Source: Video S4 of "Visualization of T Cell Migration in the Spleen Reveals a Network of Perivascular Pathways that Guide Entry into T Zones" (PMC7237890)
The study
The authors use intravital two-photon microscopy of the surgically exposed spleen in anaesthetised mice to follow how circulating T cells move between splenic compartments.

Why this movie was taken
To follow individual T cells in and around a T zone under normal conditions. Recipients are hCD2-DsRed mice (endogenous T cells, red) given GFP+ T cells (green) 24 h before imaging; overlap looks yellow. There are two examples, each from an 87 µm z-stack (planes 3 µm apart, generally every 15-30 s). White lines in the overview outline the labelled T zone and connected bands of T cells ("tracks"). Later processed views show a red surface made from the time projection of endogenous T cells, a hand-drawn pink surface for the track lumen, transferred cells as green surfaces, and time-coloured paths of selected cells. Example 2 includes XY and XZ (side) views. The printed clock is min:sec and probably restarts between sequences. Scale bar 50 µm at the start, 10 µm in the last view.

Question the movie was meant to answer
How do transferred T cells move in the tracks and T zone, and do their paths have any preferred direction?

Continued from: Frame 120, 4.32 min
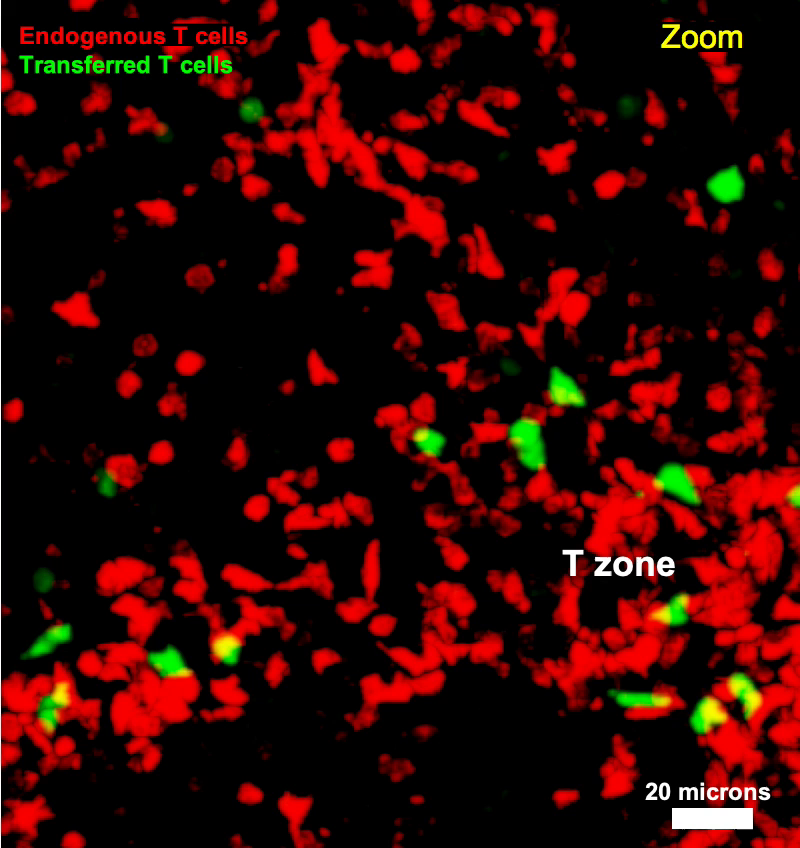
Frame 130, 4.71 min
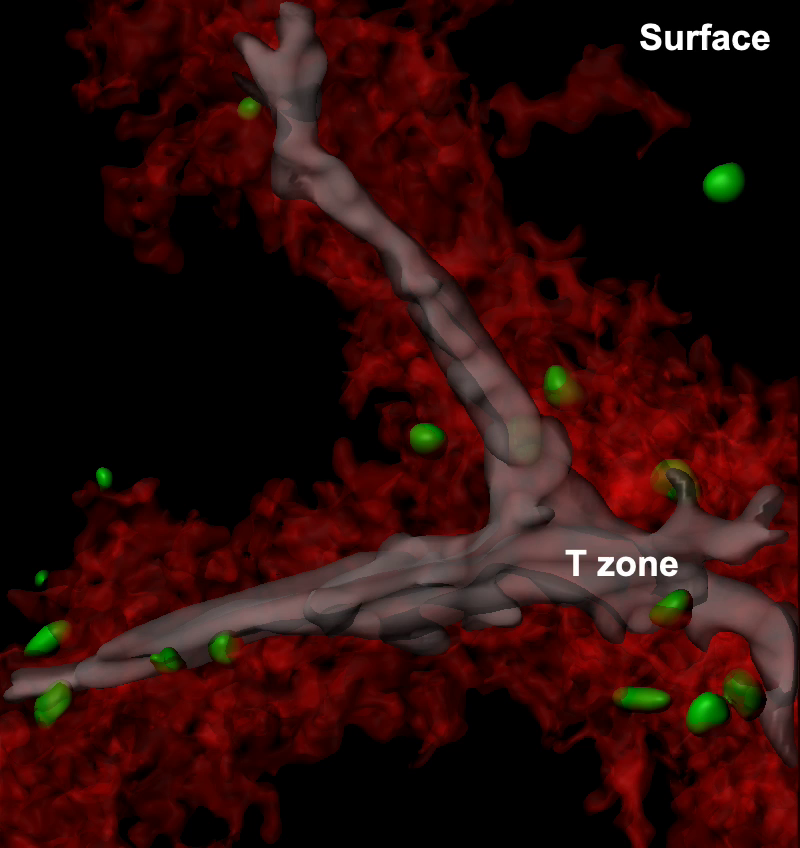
The T cells have not migrated between these views: the GFP+ cells keep their positions, now redrawn as smooth surfaces. What is new is the tracks' architecture. Summed over time, endogenous T cells form two continuous bands that merge at the T zone, around a branching, hand-drawn lumen. Cell-poor gaps near the T-zone label lie along its course, giving it some independent support. The tracks may therefore be sleeves of T cells around a core, probably a central arteriole and its branches. In other work, splenic T zones form as periarteriolar sheaths, whose stroma could provide a crawling scaffold, but neither vessel nor stroma is labelled here.

Most GFP+ cells lie in or beside these sleeves, while a few sit outside, including the round one in the surrounding tissue. A cell overlapping the lumen near the junction may lie in front or behind, so it is not evidence of T cells inside. A dim GFP+ cell beside the chain-like band's outer end shows that it is not empty of transferred cells.

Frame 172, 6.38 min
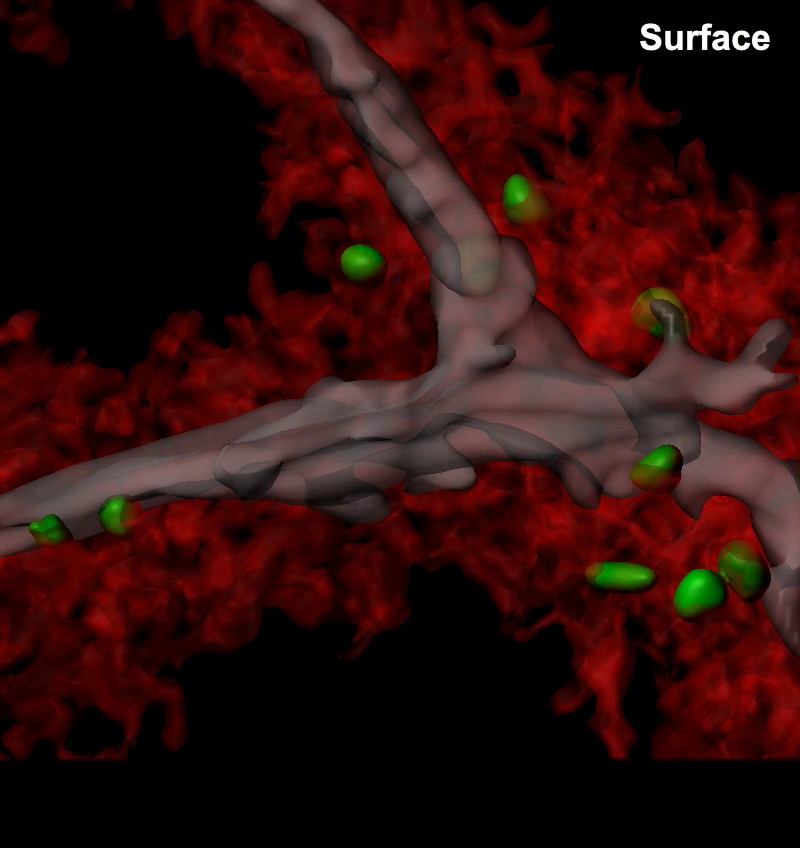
The T cells do not migrate in this interval: every GFP+ cell keeps its place relative to its neighbours and to the lumen as the view closes in on the T-zone junction, so outer cells that drop out have not left the tissue. Direction is still untested here.

The closer view sharpens where the cells sit. In the flank band, two GFP+ cells lie along the lumen's edge, and another does so at the T zone. Others, including a group of three beyond the T zone, are farther out among endogenous T cells. If the core is an arteriole, as guessed earlier, transferred cells may use the sleeve's full thickness rather than only a path along the vessel wall, although cells in front of or behind the lumen could look adjacent to it.

The endogenous T-cell surface follows both arms and meets around their junction, which would let crawling cells pass from either arm into the T zone without leaving a T-cell-rich environment.

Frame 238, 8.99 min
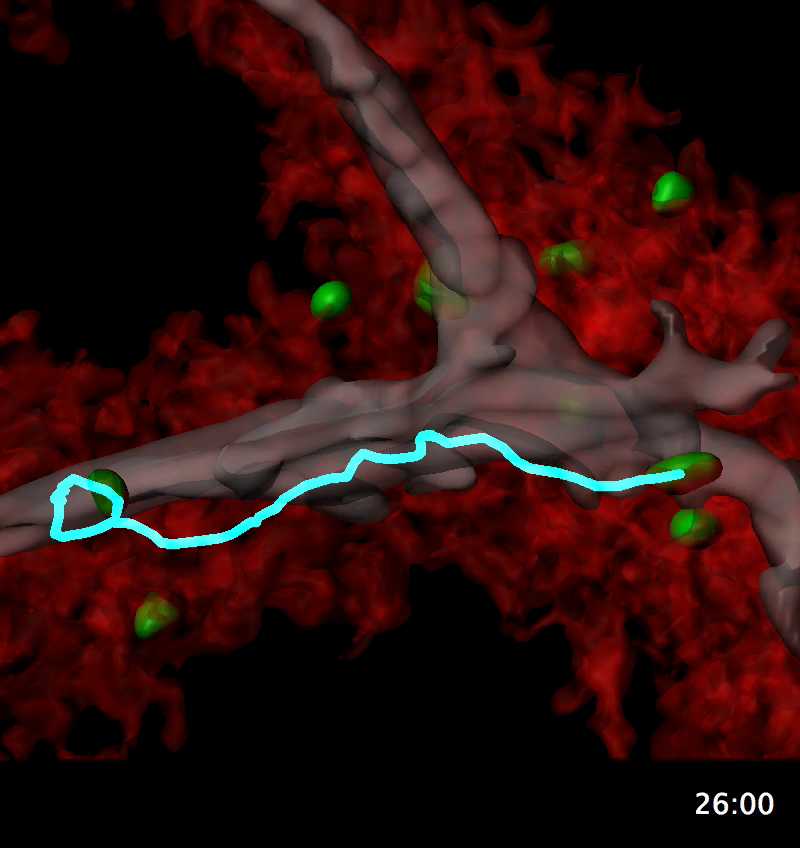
Two transferred T cells use the flank band as a route to the T zone, giving clear single-cell evidence of directed travel. One first crawls outward, loops through roughly its first eight minutes, then reverses and heads inward, so by 26:00 on the printed clock it lies about 12 cell diameters from its start, at the T zone. The other starts farther out, wavers, then takes the lead and arrives by about 21:36; its path is no longer drawn at the end, which need not mean it left. Their timing and positions match the leading and following cells already seen in this band, so they are closer views of that pair, not additional arrivals.

Both follow the lumen's length, yet their paths cross and then diverge to different distances from it. This suits a broad stromal scaffold better than a single rail or flow inside a vessel. The early loop suggests that polarity is set locally before any chemokine bias, perhaps from CCR7 ligands, prevails.

A third, unselected GFP+ cell also crawls in from the outer band in the first nine minutes and moves up between the pair. Other GFP+ cells linger or appear in the outer band, and the round cell outside shifts only about one diameter. The chosen paths do not measure how often cells travel outward.

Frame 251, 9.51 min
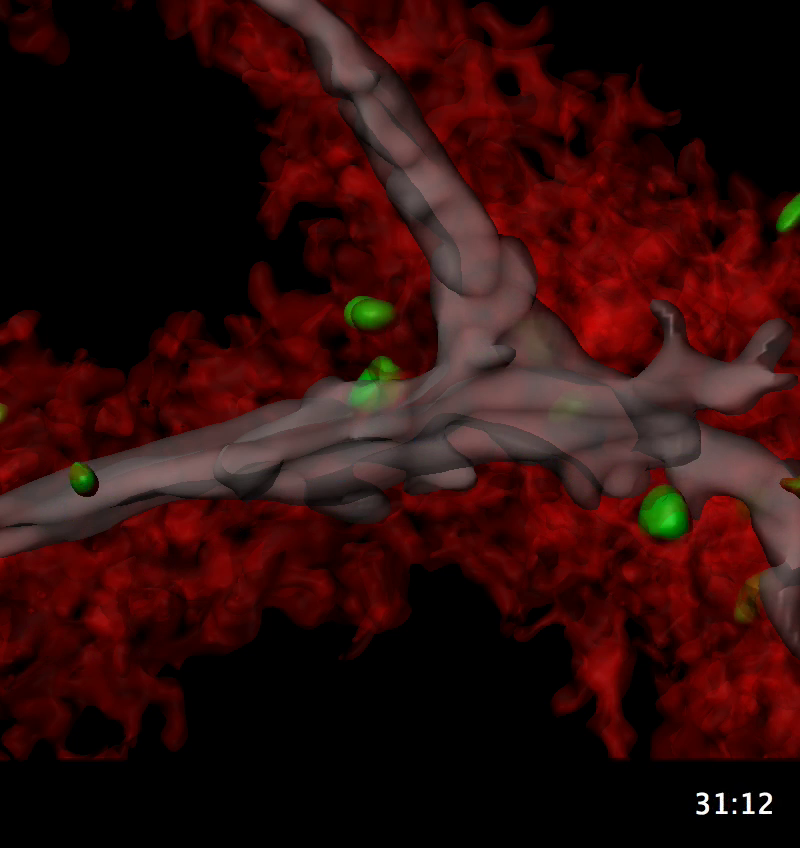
The tracked T cell finishes its trip by continuing past the lumen's fork into the T zone. It covers about a cell diameter and a half by 27:36, nearly stalls for two minutes, then slips out of the view with its path. This braking fits a switch from following the band to local search.

The unselected cells show traffic running both ways. In the outer flank band, one GFP+ cell crawls steadily outward by about three diameters until it leaves the view around 30:24; its time and place match the outward journey already seen in the overview, so this is the same event. Another moves from the junction to the inner end of the flank band, stretching as it passes along and apparently behind the lumen, then pauses and edges back. It shows that the two arms are connected for crawling cells. Inward bias is therefore partial, as expected if a stromal scaffold (unlabelled) permits both directions and CCR7 ligands only tilt the choice.

A cell beside the outer lumen barely shifts, whereas the round one between the arms changes shape and moves about one diameter, so it is slow rather than fixed.

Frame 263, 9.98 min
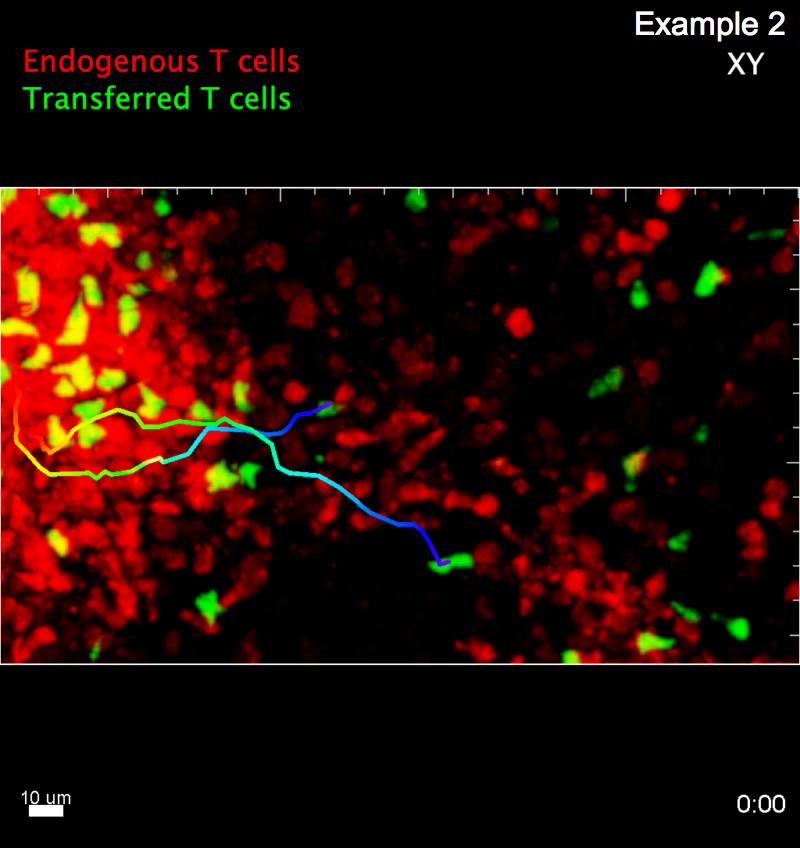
Example 1 ends with transferred T cells searching locally rather than travelling. Over its last four minutes, the cell at the inner end of the flank band moves about one diameter away from the lumen, then stops near the slow cell between the arms. A T-zone cell moves from beside the lumen's fork to overlap it, stretches, then settles. The outer-band cell stays put.

In a second T zone, two selected T cells have whole journeys drawn in advance, so their motion is not yet seen. The early ends of both paths coincide with GFP+ cells outside the dense T zone; the later ends lie inside it, about 90 and 120 µm away. Separate starts, convergence along a sparse band of elongated endogenous cells and few reversals suggest a shared route, probably along unlabelled stroma, with guidance possibly from CCR7 ligands. Once inside, the paths diverge and one turns sharply, consistent with search replacing directed travel. Several other transferred cells start in the outer tissue, so two chosen examples cannot show how common this is.

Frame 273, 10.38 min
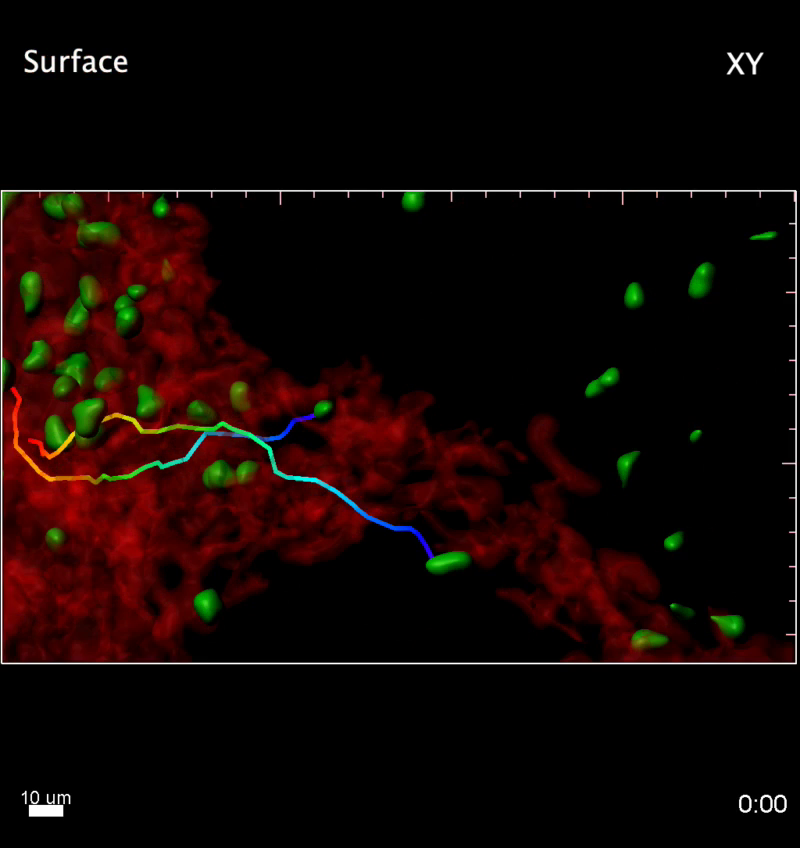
The T cells have not moved: the clock still reads 0:00 and each GFP+ cell keeps its place, now redrawn as a surface. What is new is the shape of the route. Summed over time, the endogenous T cells that looked sparse at one moment merge into a porous band that tapers outward from the T zone, as expected if many cells repeatedly use the same territory. Its curved strands may be traces of individual crawling cells, or of cells following unlabelled stroma.

Both selected paths run largely along this band. The nearer cell begins within its outline, while the farther one starts at or just beyond its edge and then joins it, so a track may be entered from the side as well as from its outer end. Depth could alter that reading. Several GFP+ cells lie well off the band. The tissue around them is not free of endogenous T cells, since the scattered ones seen before are simply left out of this surface.

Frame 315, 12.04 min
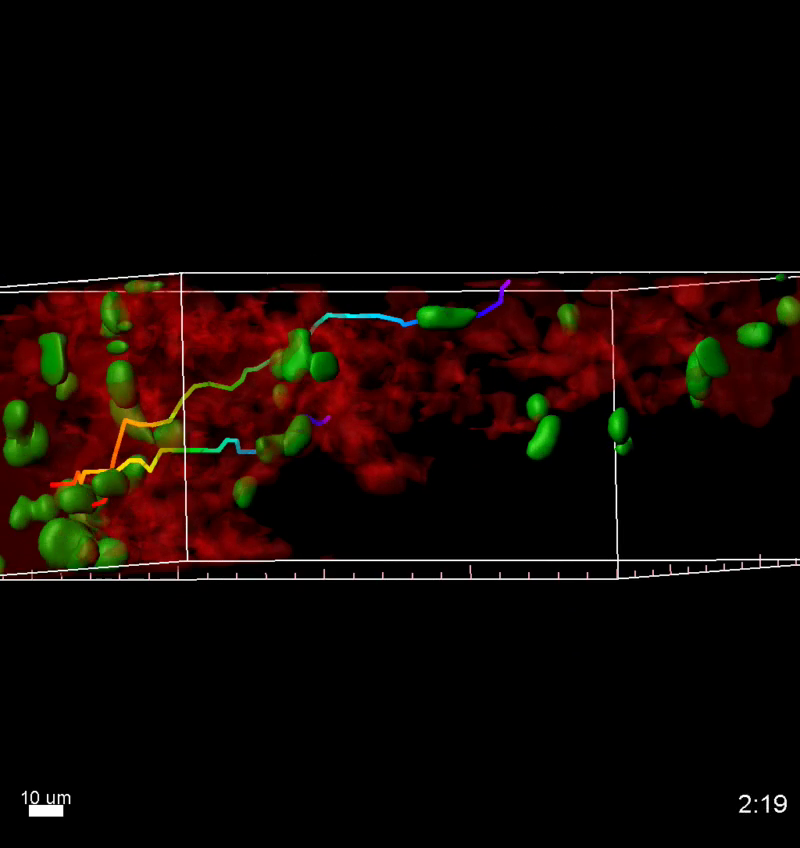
Seen from the side, the two selected T cells approach the T zone at different depths. Their paths crossed when viewed from above, but here they are separated by roughly 25 µm, so the cells need not have shared a strand; this corrects the earlier hint of a shared route. One path starts near the upper limit of the imaged volume, runs almost level, then descends about 60 µm. The other starts in mid-depth and stays flatter. The endogenous T-cell band is thick but confined outward to the upper part of the volume, broadening in depth at the T zone, so it offers several parallel ways in, probably along unlabelled stroma.

Motion begins only now. By 2:19 the farther cell, stretched along its path, has crawled about 20 µm inward, a typical T-cell speed; the nearer one appears to advance about half that. Two cells farther out change shape but barely move, so inward crawling remains selective.

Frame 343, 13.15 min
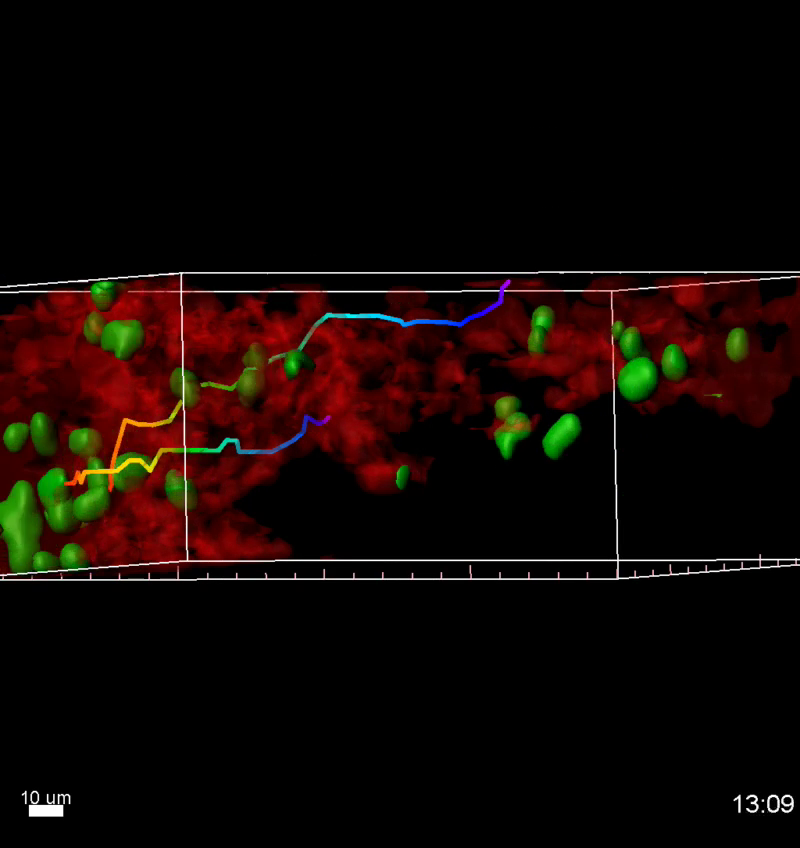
The tracked T cells show how quickly a route into the T zone can be crossed once a cell commits. By 4:15 on the printed clock, the farther cell has crawled about 30 µm along the shallow part of its path, roughly 15 µm/min and faster than at the outset. GFP+ cells then occupy successively later stretches of both paths, consistent with arrival in the T zone by about 11-13 minutes, though crowding there makes identity less certain.

Cells farther out move much more slowly. A pair at the band's lower margin and a cell above it creep inward only 7-9 µm over about 11 minutes, a shared shift that could include tissue drift. A nearby cell covers about 16 µm, mostly late, so some is probably its own crawling. Another cell appears abruptly below the band at 8:08, probably coming into the imaged or detected volume, and then moves about 17 µm deeper with little inward gain. Such unequal behaviour within one region suggests that polarity and adhesion, perhaps on unlabelled stroma, decide which cells commit.

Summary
Splenic T cells reach the white-pulp T zone largely by crawling; other work shows that CCR7 and its stromal ligands guide them. Here endogenous T cells form a dense T zone with radiating tracks whose layout persists for about 36 minutes (0.00-3.92 min) while individual transferred cells move through. Inward climbing in the long track and flank band is already visible early (0.75-1.43 min), becomes sustained (1.94 min) and recurs in bursts (2.38-3.88 min), alongside outward and sideways movement (1.94, 2.38, 3.45 min). Inside the T zone, cells met, parted and turned, as in local searching. Close-up, endogenous cells ensheathe a branching lumen (4.71 min), probably an arteriole; in a companion recording from this study, injected dextran outlined a vessel inside such a sleeve. Two selected cells followed this sheath to the T zone, one after an outward loop (8.99 min); they are apparently the flank pair already seen in the overview. In example 2, two selected cells ran inward at separate depths, one at about 15 µm/min, with paths ending in the T zone (12.04-13.15 min). Some cells outside stayed arrested.

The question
Largely answered for direction. Transferred T cells crawl along the tracks individually, with pauses and reversals. Of 99 path segments tracked outside the T zone in example 1, 41 ended more than one cell diameter nearer to it, 8 farther away and 50 neither; other tracking settings gave a three- to sixfold excess of inward over outward. Some segments belong to the same cell, and all are projections of depth, so this is a bias rather than a rate of entry. Inside the T zone, paths had no common direction. The preference is not absolute: one flank-band cell moved in and then out (2.77, 3.45 min; the outward cell at 9.51 min is the same one), and another left the long track and came back (1.94-3.45 min). Slow, stop-start movement fits active crawling, not blood flow. The four drawn paths were chosen, and the example 1 pair is not independent of the overview. Example 1's two scale bars disagree about 1.6-fold, so its distances are safest in cell diameters. Chemokines and stroma are not tested here; the companion recording of Ccr7-/- T cells is described as showing movement on the tracks without an inward preference.

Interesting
1. Direction can reverse within one cell. One looped outward for about eight minutes before travelling inward (8.99 min), and another left the long track sideways, went about seven diameters away and returned to its outer end (1.94-3.45 min). Polarity may arise locally before a weak chemokine bias prevails. The reversals are clear, their cause speculative. Track all cells in three dimensions, measuring turning angles with CCR7 blocked or its ligands absent.

2. Round cells outside the tracks kept their arrangement for over 30 minutes (0.00 versus 3.92 min), though some others there moved. They may be adhering to macrophages or stroma, or poorly motile; lymphocytes in red pulp are known to move more slowly (PMC13721799). Arrest is well supported for four cells, its cause unknown. Label macrophages, stroma and dead cells, and block integrins.

3. Cells used different distances from the lumen (6.38, 8.99 min) and, in example 2, depths about 25 µm apart (12.04 min); one entered from a T-cell-poor gap between tracks (3.88 min). Tracks may therefore offer many parallel strands rather than one rail. In other work, aligned collagen in splenic T zones goes with straighter, faster migration (PMC13721799). I am moderately sure about the separation and unsure about the scaffold. Image T cells with labelled fibroblastic stroma and vessels, and compare paths with fibres in three dimensions.

